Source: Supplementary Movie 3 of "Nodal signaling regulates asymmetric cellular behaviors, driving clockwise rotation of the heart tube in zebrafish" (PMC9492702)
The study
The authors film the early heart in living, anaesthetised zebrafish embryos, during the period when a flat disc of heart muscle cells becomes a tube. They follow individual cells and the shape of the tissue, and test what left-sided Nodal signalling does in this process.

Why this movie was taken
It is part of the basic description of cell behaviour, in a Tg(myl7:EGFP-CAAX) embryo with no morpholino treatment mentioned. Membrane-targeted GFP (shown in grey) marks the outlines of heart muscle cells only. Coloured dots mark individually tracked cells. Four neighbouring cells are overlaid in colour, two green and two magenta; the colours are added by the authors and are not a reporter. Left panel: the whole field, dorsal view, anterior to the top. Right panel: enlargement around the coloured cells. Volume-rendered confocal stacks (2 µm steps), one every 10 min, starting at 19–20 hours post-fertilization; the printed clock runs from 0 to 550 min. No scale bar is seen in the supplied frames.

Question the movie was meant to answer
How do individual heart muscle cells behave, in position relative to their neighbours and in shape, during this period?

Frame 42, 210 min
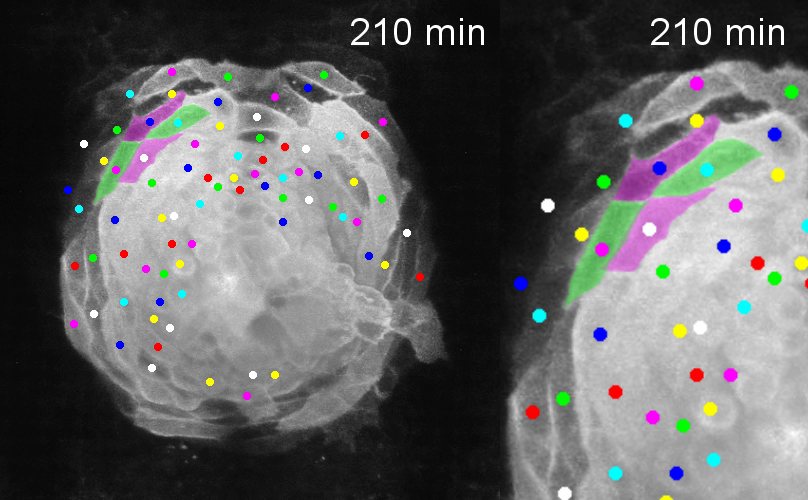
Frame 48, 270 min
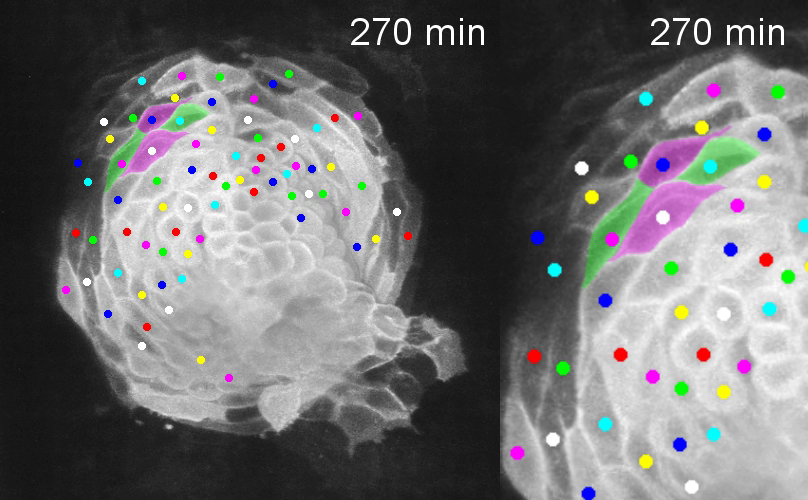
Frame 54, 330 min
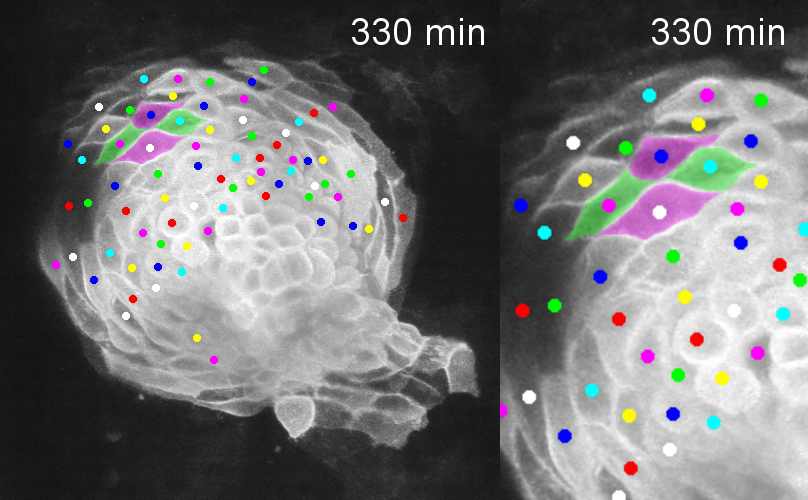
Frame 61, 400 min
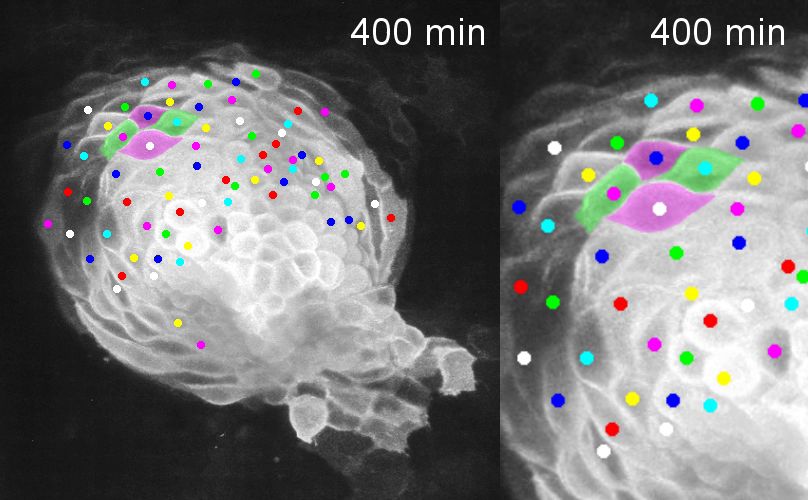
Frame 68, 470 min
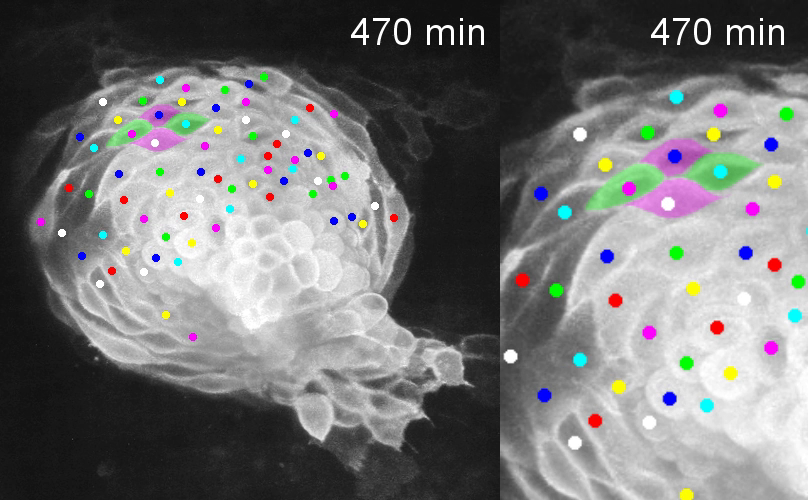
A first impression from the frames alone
Neighbour exchange stalls for hours at a near four-way vertex and its contacts reverse. Seen: the long border between the magenta cells shrinks almost to a point by 170-180 min. For about six hours the four cells then stay at or near one vertex, and the apparent contact switches between the green and magenta pairs. Known: in many epithelia a shrunken junction soon grows into a new one. Inference: the limiting step here may be growth of the new junction, or opposing circumferential and radial stresses may hold the vertex in balance. A stalled exchange still makes the group shorter along the rim, so useful shape change need not require a completed exchange.

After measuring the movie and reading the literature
Showcase heart-cell neighbour swap never clearly completes
In one group of four zebrafish heart cells used to illustrate neighbour swapping, the old border shrinks for about three hours and then stays short for about six more without a lasting replacement being seen, while the back-and-forth switching in the coloured movie is not reproduced in the uncoloured one.

What could not be tested comes first: this is one quartet in one embryo, seen in projection, with no depth sections and no junction, myosin or force data. I found no usable real completed exchange as a positive control.

During zebrafish heart tube formation, a ring of elongated muscle cells shortens around its circumference. The authors illustrate neighbour exchange with four cells: two greens are said to meet and part two magentas. The first reader saw this stop at a four-way vertex for six hours, with contacts flipping.

The stop is seen (1 of 1 quartet). The painted magenta-magenta border falls from about 48 px to 12 px by 160-180 min and is at most 23 px from 170 min on; the green-green border never exceeds 5 px.

The flips are in the paint: green-green leads in 7 of 39 frames, with nine switches. Movie 4 shows the same embryo, on a clock about 30 min later, with these cells unpainted. There, watershed on bare membrane keeps the magenta pair together in 37 of 38 time points, or 35-36 of 38 in a local version. The exceptions are 560 min in both versions, and 240 and 300 min, both annotated frames, in the local one only. Averaged images show the upper magenta cell as a wedge reaching the lower one, clearest at about 360-540 min. Synthetic quartets show a bias of about 5 px toward the magenta pair, but any green-green border of 4 px or more was found. So lasting new contact is unlikely in this view, while flips below 4 px, especially in the hard-to-read 270-350 min, remain possible.

Why it stops is untested. The paper gives a tissue-level account: overlap rises to about 3 h, then barely changes while cells shorten, and 'cells stop exchanging neighbors'. This quartet has similar timing, so I infer that it was caught unfinished when the tissue changed phase. Slow junction growth or balanced stresses cannot be told apart from that. The reader's point that an unfinished exchange can still shorten the group fits: green-green distance falls from 155 to 84 px after about 170 min, along with shrinking cells.

One mild tension with the paper remains. Its Fig. 3c legend says the greens met and separated the magentas; a lasting separation is not seen in the unpainted data. Contact at another depth could reconcile them, and the authors acknowledge the 2D limit.

Slow, stalled and reversible exchanges are known in flies and models (PMC8180261, PMC11500814, PMC5703647). What is left as new is one hours-long case in the heart disc. 3D segmentation of many quartets would decide.

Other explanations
1) True fluctuating four-way vertex with reversals (first reader). For: 7 of 39 painted frames with GG, 1 of 38 (whole-field) or 2-3 of 38 (local) unpainted time points with GG, unclear 270-350 min, paint near a point at 300-350 min. Against: 37 of 38 unpainted time points keep MM, and a GG of 4 px or more was always found in the synthetic test. About 0.2; flips under 4 px cannot be excluded.
2) Neighbours differ with depth, or overlapping membranes mislead. For: double and oblique lines, volume rendering, the authors' own 2D caveat; scutoid packing is known (PMC6063940, abstract only). No section is available, so untested. About 0.25; can coexist with the others.
3) Exchange completed, as the Fig. 3c legend says. For: painted GG at 540-550 min, unpainted GG at 560. Against: MM returns at 570 and precedes it. About 0.1 for a lasting new contact in projection.
4) Limiting growth of a new junction, or balanced circumferential and radial stress: untested, no junction, myosin or force data.

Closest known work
Nearest on biology: PMC9492702 (source, opened): same cells, same early-rearrangement / later-shortening switch; presents this exchange as completed.
Nearest on the phenomenon: PMC8180261 (opened): fly cone cells exchange neighbours over about 10 h through a four-way stage, with modelled stable four-way and pre-exchange states. Same hours scale; differs because that exchange completes and is in a fly eye.
PMC11500814 (opened): model of stalled and reversible T1s; cites fly vertices of four or more cells persisting 15-40 min.
PMC5703647 (opened): fly notum, reversible T1s and four-way vertices reverting to the original junction; minutes scale, junction marker.
PMC8211246 (abstract only): T1 delay times in a model.
Left as new: only one hours-long, apparently unfinished exchange in the zebrafish heart disc, in projection. One search for neighbour exchange in the cardiac disc found no report of dwell time.

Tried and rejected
Un-mixing the overlay colour to recover membrane in Movie 3: chroma blur made it only partly readable. Whole-field search in Movie 4 for completed exchanges as a real positive control: 130 sign-switch candidates from 10,752 quartets, but most lack shared borders with all neighbours; of three viewed, one was ambiguous and two lay in saturated tissue before about 300 min. So it serves neither as a control nor as an estimate of how common arrest is. A synthetic control replaced it. Early painted border lengths are noisy because merged magenta masks are split by watershed. Dot tracking in Movie 4 in the earliest frames is unreliable for one green cell, and those frames were not used. A step in image brightness at 150-160 min is close to the end of shrinkage, and another is at 260-270 min; the shrinkage is gradual and precedes them, so they are not a likely cause.

